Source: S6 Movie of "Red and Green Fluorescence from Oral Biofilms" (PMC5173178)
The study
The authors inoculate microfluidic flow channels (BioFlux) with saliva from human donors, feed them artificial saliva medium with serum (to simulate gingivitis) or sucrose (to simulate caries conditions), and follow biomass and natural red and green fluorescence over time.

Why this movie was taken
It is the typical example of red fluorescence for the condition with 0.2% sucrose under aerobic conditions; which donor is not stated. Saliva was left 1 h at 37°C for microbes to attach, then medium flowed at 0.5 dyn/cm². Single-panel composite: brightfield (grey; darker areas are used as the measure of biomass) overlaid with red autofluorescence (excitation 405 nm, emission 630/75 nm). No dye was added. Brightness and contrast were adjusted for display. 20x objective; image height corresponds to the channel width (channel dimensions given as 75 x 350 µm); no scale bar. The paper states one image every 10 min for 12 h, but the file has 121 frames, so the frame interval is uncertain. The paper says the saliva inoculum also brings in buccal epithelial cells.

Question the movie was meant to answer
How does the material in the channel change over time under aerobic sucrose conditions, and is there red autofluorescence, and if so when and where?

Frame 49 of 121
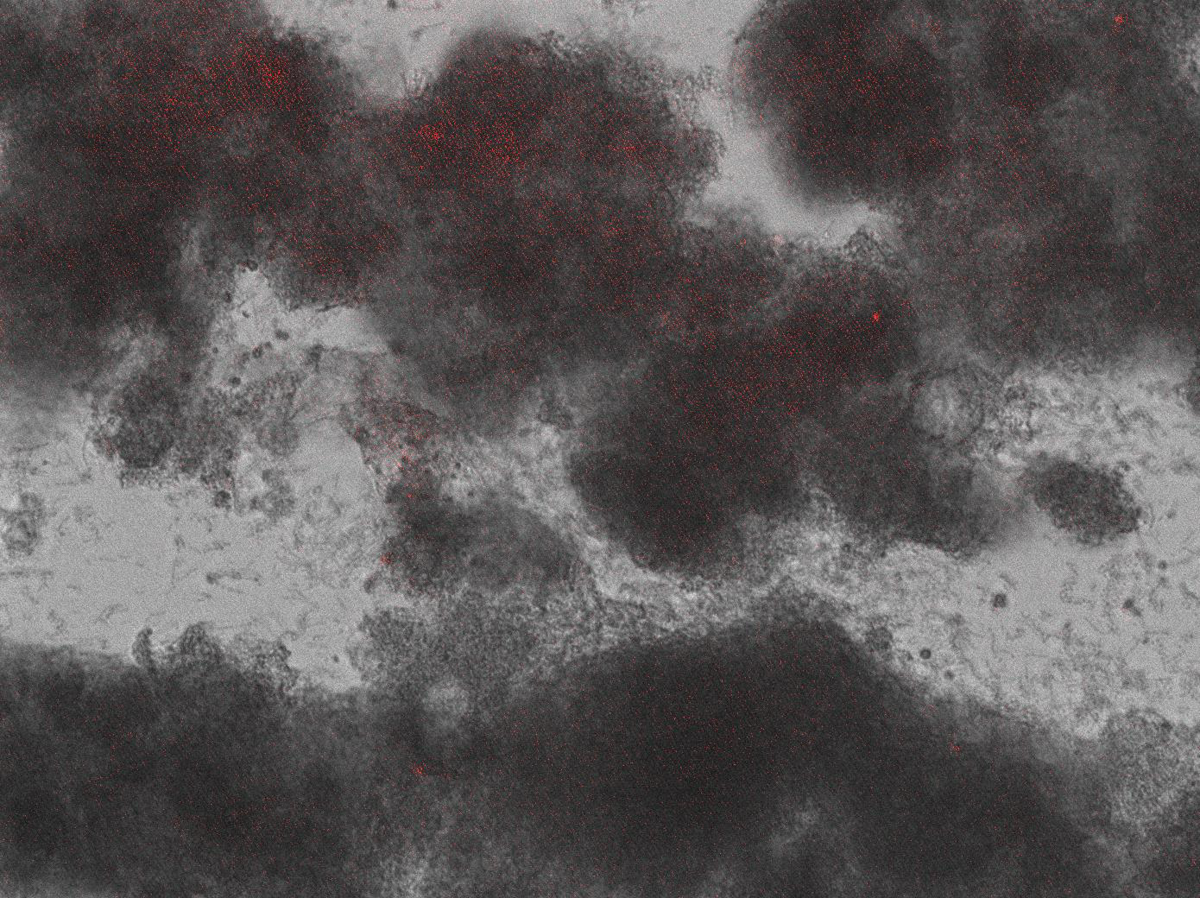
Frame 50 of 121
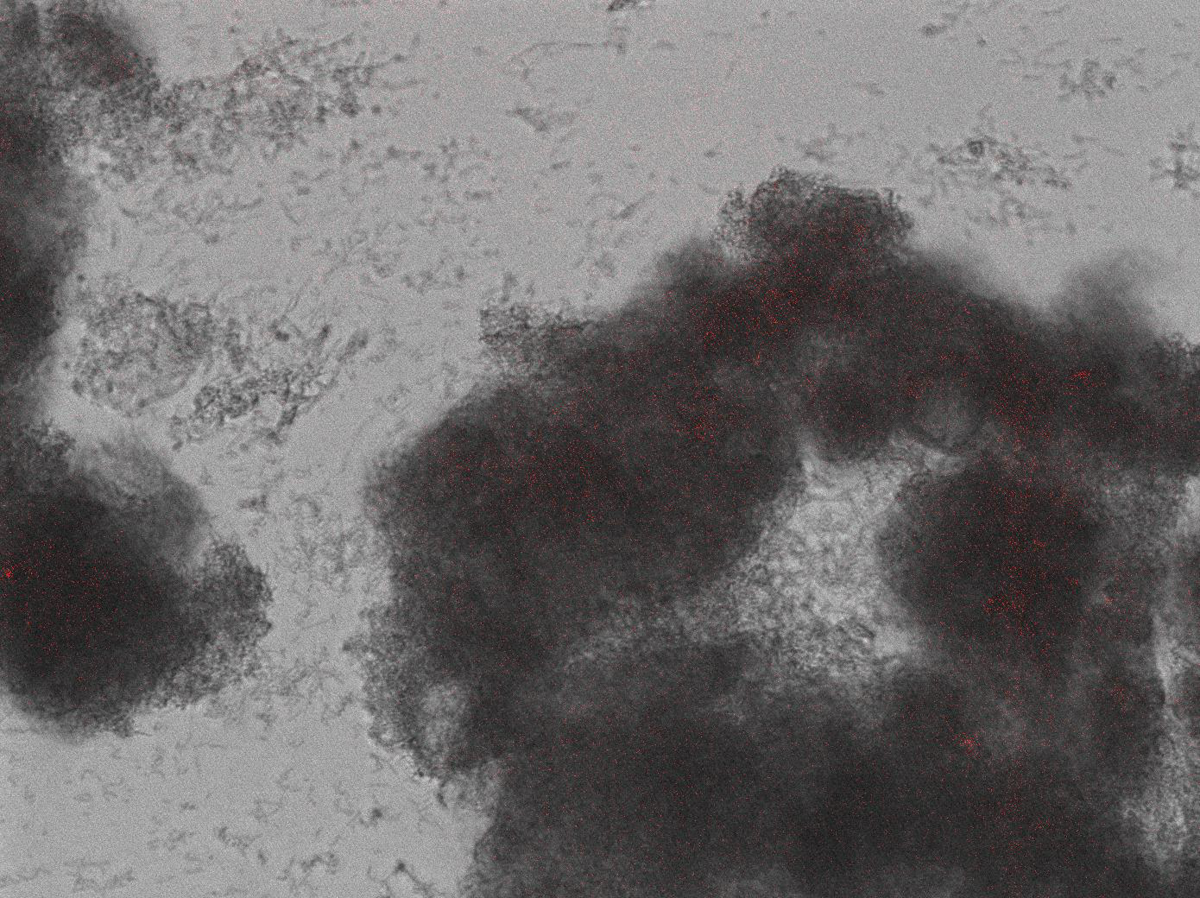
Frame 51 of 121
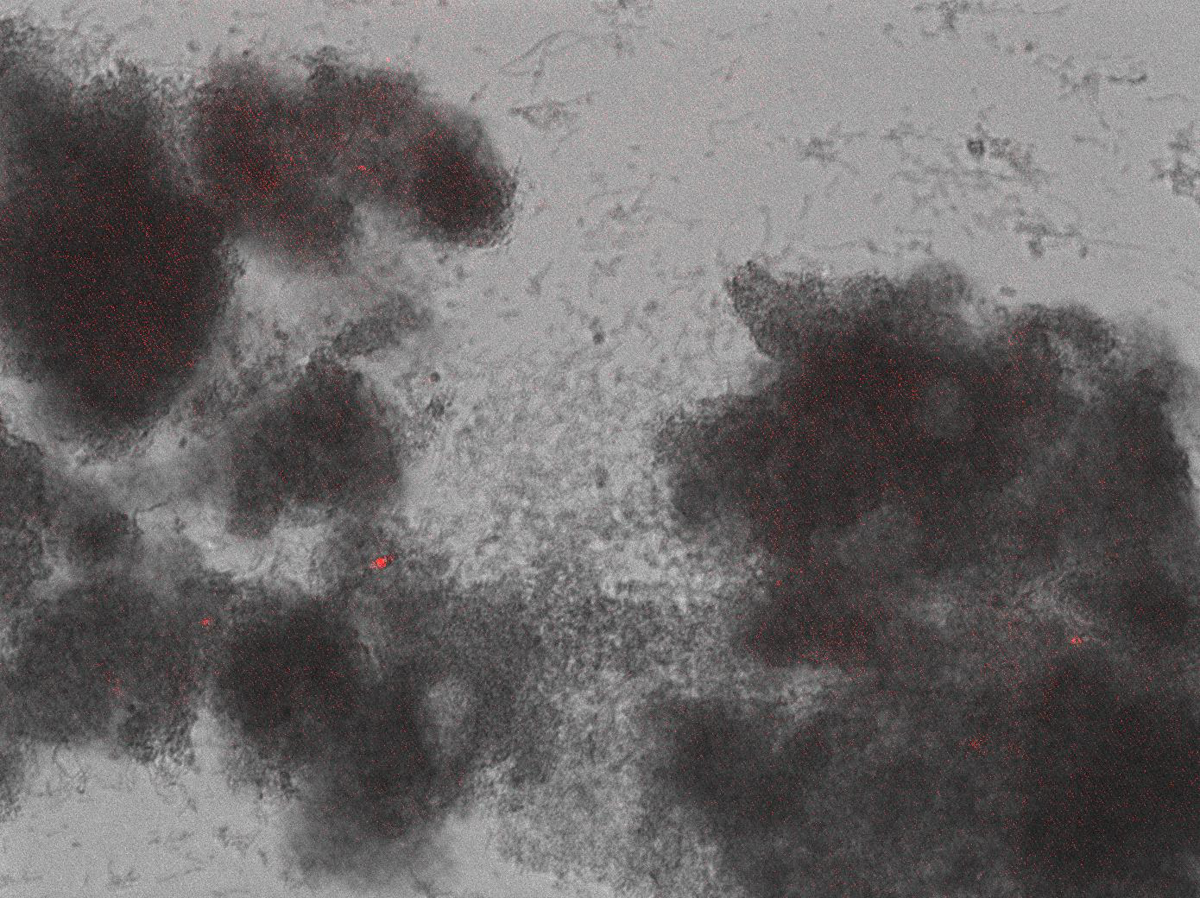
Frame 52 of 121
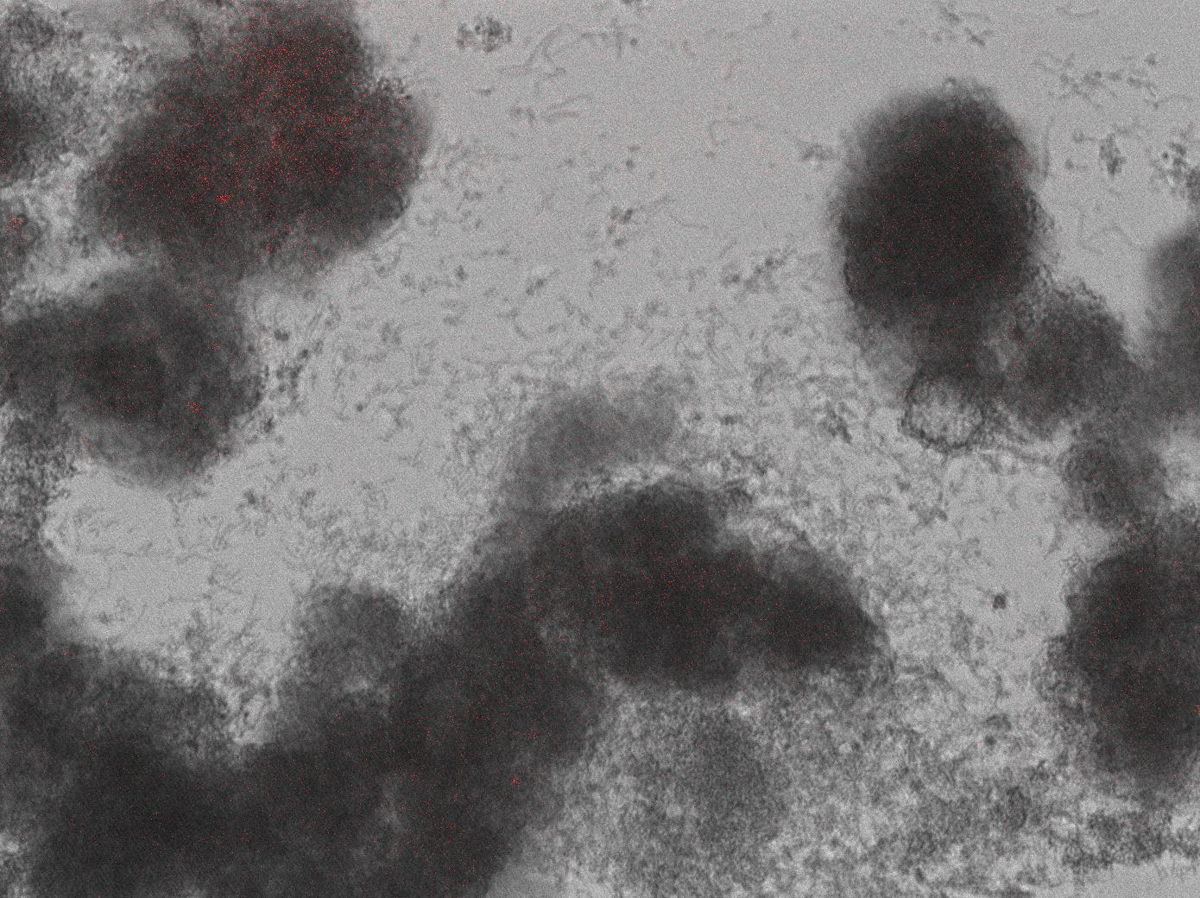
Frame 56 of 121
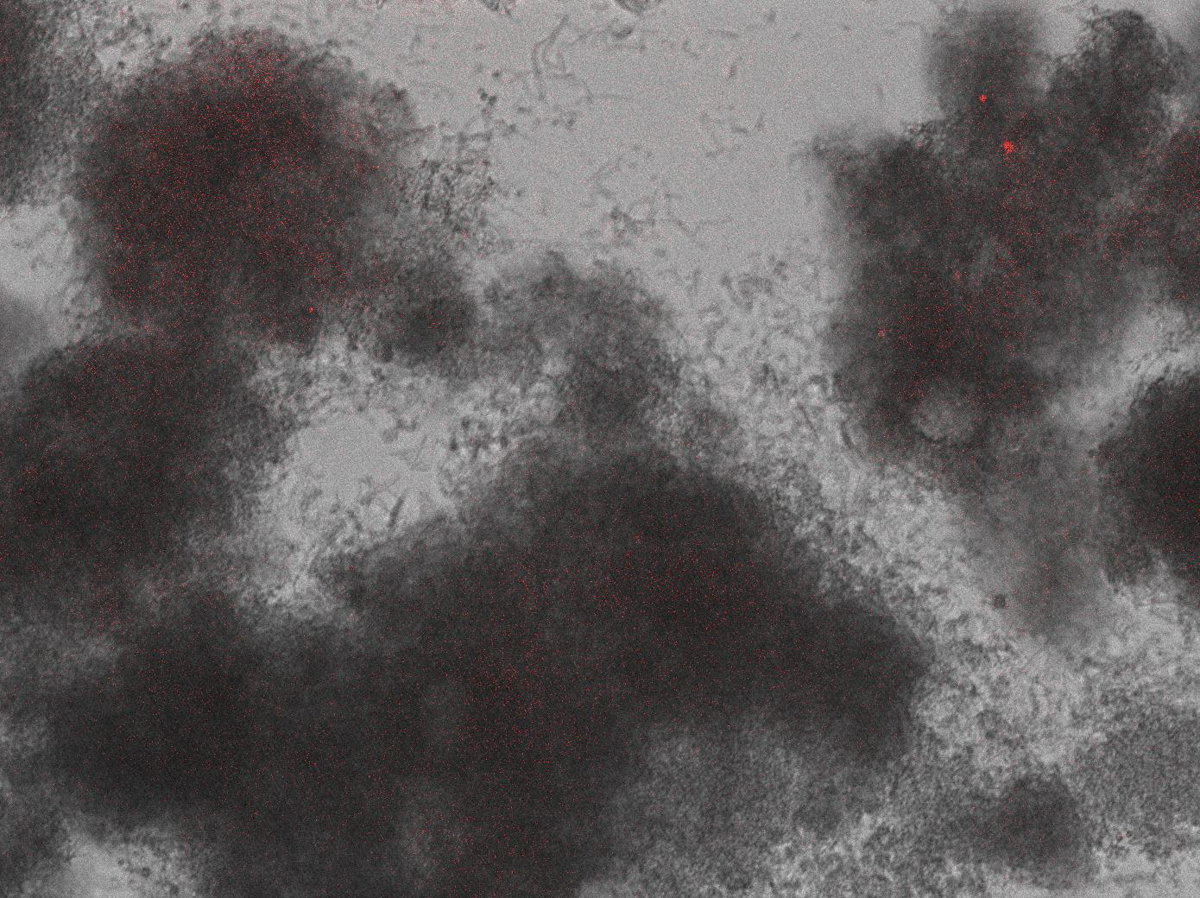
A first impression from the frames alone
Imported biomass is red and resident biomass is not: possibly unequal 405 nm exposure history. Seen: colonies growing in the field to frame 45 show no convincing red. Diffuse red appears with masses newly lodged or shifted from frame 47, and the brightest late aggregate then loses a third to a half of its signal while at rest. Established: porphyrins bleach under violet light. Inference: resident cells are exposed at every frame, whereas material from outside the field may arrive unbleached. Part of the red contrast between pieces, and some of the apparent onset, could therefore reflect light dose rather than species or age. The same exposure could also stress porphyrin-containing cells.

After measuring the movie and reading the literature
Imported clumps' redness is confounded by image position
Clumps that drift into view look redder than colonies that grew there, but the one dense home-grown colony that could be compared fairly sits where red shows weakly in the image and was about as red as newcomers there, so light exposure is not needed to explain it, although it was not tested directly.

The decisive test, a neighbouring field never exposed to violet light, is not in these data. What could be checked is whether colonies that grew in view are less red than comparable newcomers. By eye they are: mean red excess is about 1 until frame 46, 2.2 at frame 47 and 19 at frame 61.

The comparison is confounded by position. Empty frames are redder at the top in 3 of 3 red movies but not in green, and the paper's raw red images agree. Among newcomers alone, at equal darkness and green, red drops from 8.6 in the top fifth to 1.5 in the bottom fifth. The one dense resident colony lies at the bottom. Matched for row, darkness and green, it is as red as newcomers in 2 of 5 row bands; newcomers are about 30% redder in 1, and the 2 top bands, holding the reddest masses, cannot be compared. Same-frame comparisons split 2 of 4 each way. Without matching green, newcomers are much redder in the upper three bands, but also much greener. The empty-field offset is too small to account for the whole gradient, so part may be real difference between masses, or an optical effect I could not measure.

In the serum movie S2, settled biofilm gained red in 4 of 5 regions between frames 39 and 55 while imaged at every point; a weak fifth region lost some. Exposure does not necessarily keep settled biomass dark, although that movie has another medium and atmosphere.

The late fading is real. In S6 5 of 5 stationary pieces fall to about half, green falls too, and red recovers by 19-44%. Fluctuations shared with empty background suggest a lamp or camera part. In S2, between frames 55 and 80, red falls in 5 of 5 regions while green rises in 5 of 5, so something selective to red occurs there. Bleaching may contribute, but peaks are staggered and decay rates vary several-fold; chemistry or porphyrin turnover fits as well. The cause is untested.

The authors report no bleaching and, in what I read, do not compare imported with resident biomass. The nearest other paper I opened, PMC4956196, shows pH and age change this fluorescence in suspensions, and cites a 2011 paper on bleaching in oral biofilms that I could not open. What remains is a caution about position and exposure, not evidence that light dose made the contrast.

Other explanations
1. Unequal 405 nm history explains the resident/newcomer contrast. For: newcomers look redder; they are about 30% redder in 1 of 3 testable bands; exposure at each point is real (150 + 250 ms). Against: 2 of 3 testable bands equal; S2 rise in 4 of 5 regions. Not directly tested. Probability 0.12 as the main cause.

2. Photobleaching contributes to late fading. For: in S2, frames 55 to 80, red falls in 5 of 5 regions while green rises in 5 of 5 (for example 149 to 33 against 23.5 to 41), which argues against lamp drift; porphyrin bleaching is established. Against: earlier rise at the same nominal dose, peaks at different frames (mainly 51, 55-56, 61) and decay of 0.028-0.155 per frame across 179 of 300 blocks bright enough to score; in S6 green also falls and red rebounds; authors saw no bleaching. 0.45 as a contributor, 0.1 as sole cause.

3. Chemical or metabolic change (pH, oxygen, porphyrin turnover, medium). For: staggered peaks and rebound; pH and age dependence in P. intermedia. Against: nothing here measures it. 0.5 as a contributor.

4. Lamp or camera change. For: shared S6 fluctuations, including background. Against: S2 red and green move oppositely. Likely for jitter, partial for S6 fading.

5. Newcomers differ in species or age. Open in the upper bands. 0.2.

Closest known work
Nearest opened, besides the source: PMC4956196 (passages). Same suspected fluorophore; red fluorescence of Prevotella intermedia varies with pH and culture age, and light can degrade protoporphyrin IX. Differs: single-species suspensions, no drifting biofilm and no exposure series in the passages read.

PMC5173178 (source, opened): same data; says no bleaching; does not separate imported from resident.

Hope et al. 2011, 'Photobleaching of red fluorescence in oral biofilms': seen only as a reference in PMC4956196, not returned by search, not opened; a lead that the bleaching is already known.

PMC7193368 (abstract only): 405 nm imaging arrests Bacillus subtilis growth. PMC10969471 (opened, no mention of bleaching).

Left as new: only a caution specific to these movies, that position confounds red and that S2 loses red while green rises.

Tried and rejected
Red by darkness alone jumped at frame 47, but rows were mixed. Red at fixed green without row matching suggested an excess in newcomers (2.58 v 5.32); row matching removed it in 2 of 3 testable bands and left about 30% in the third. The idea that only the brightest piece fades failed: 5 of 5 fade. No repeated frames were flagged and brightfield was stable. A last per-frame script returned nothing and is not used, so no per-frame scatter or confidence interval supports the matched values. The search for the 2011 bleaching paper failed. Not possible here: unexposed fields, varied exposure intervals, raw unadjusted images.

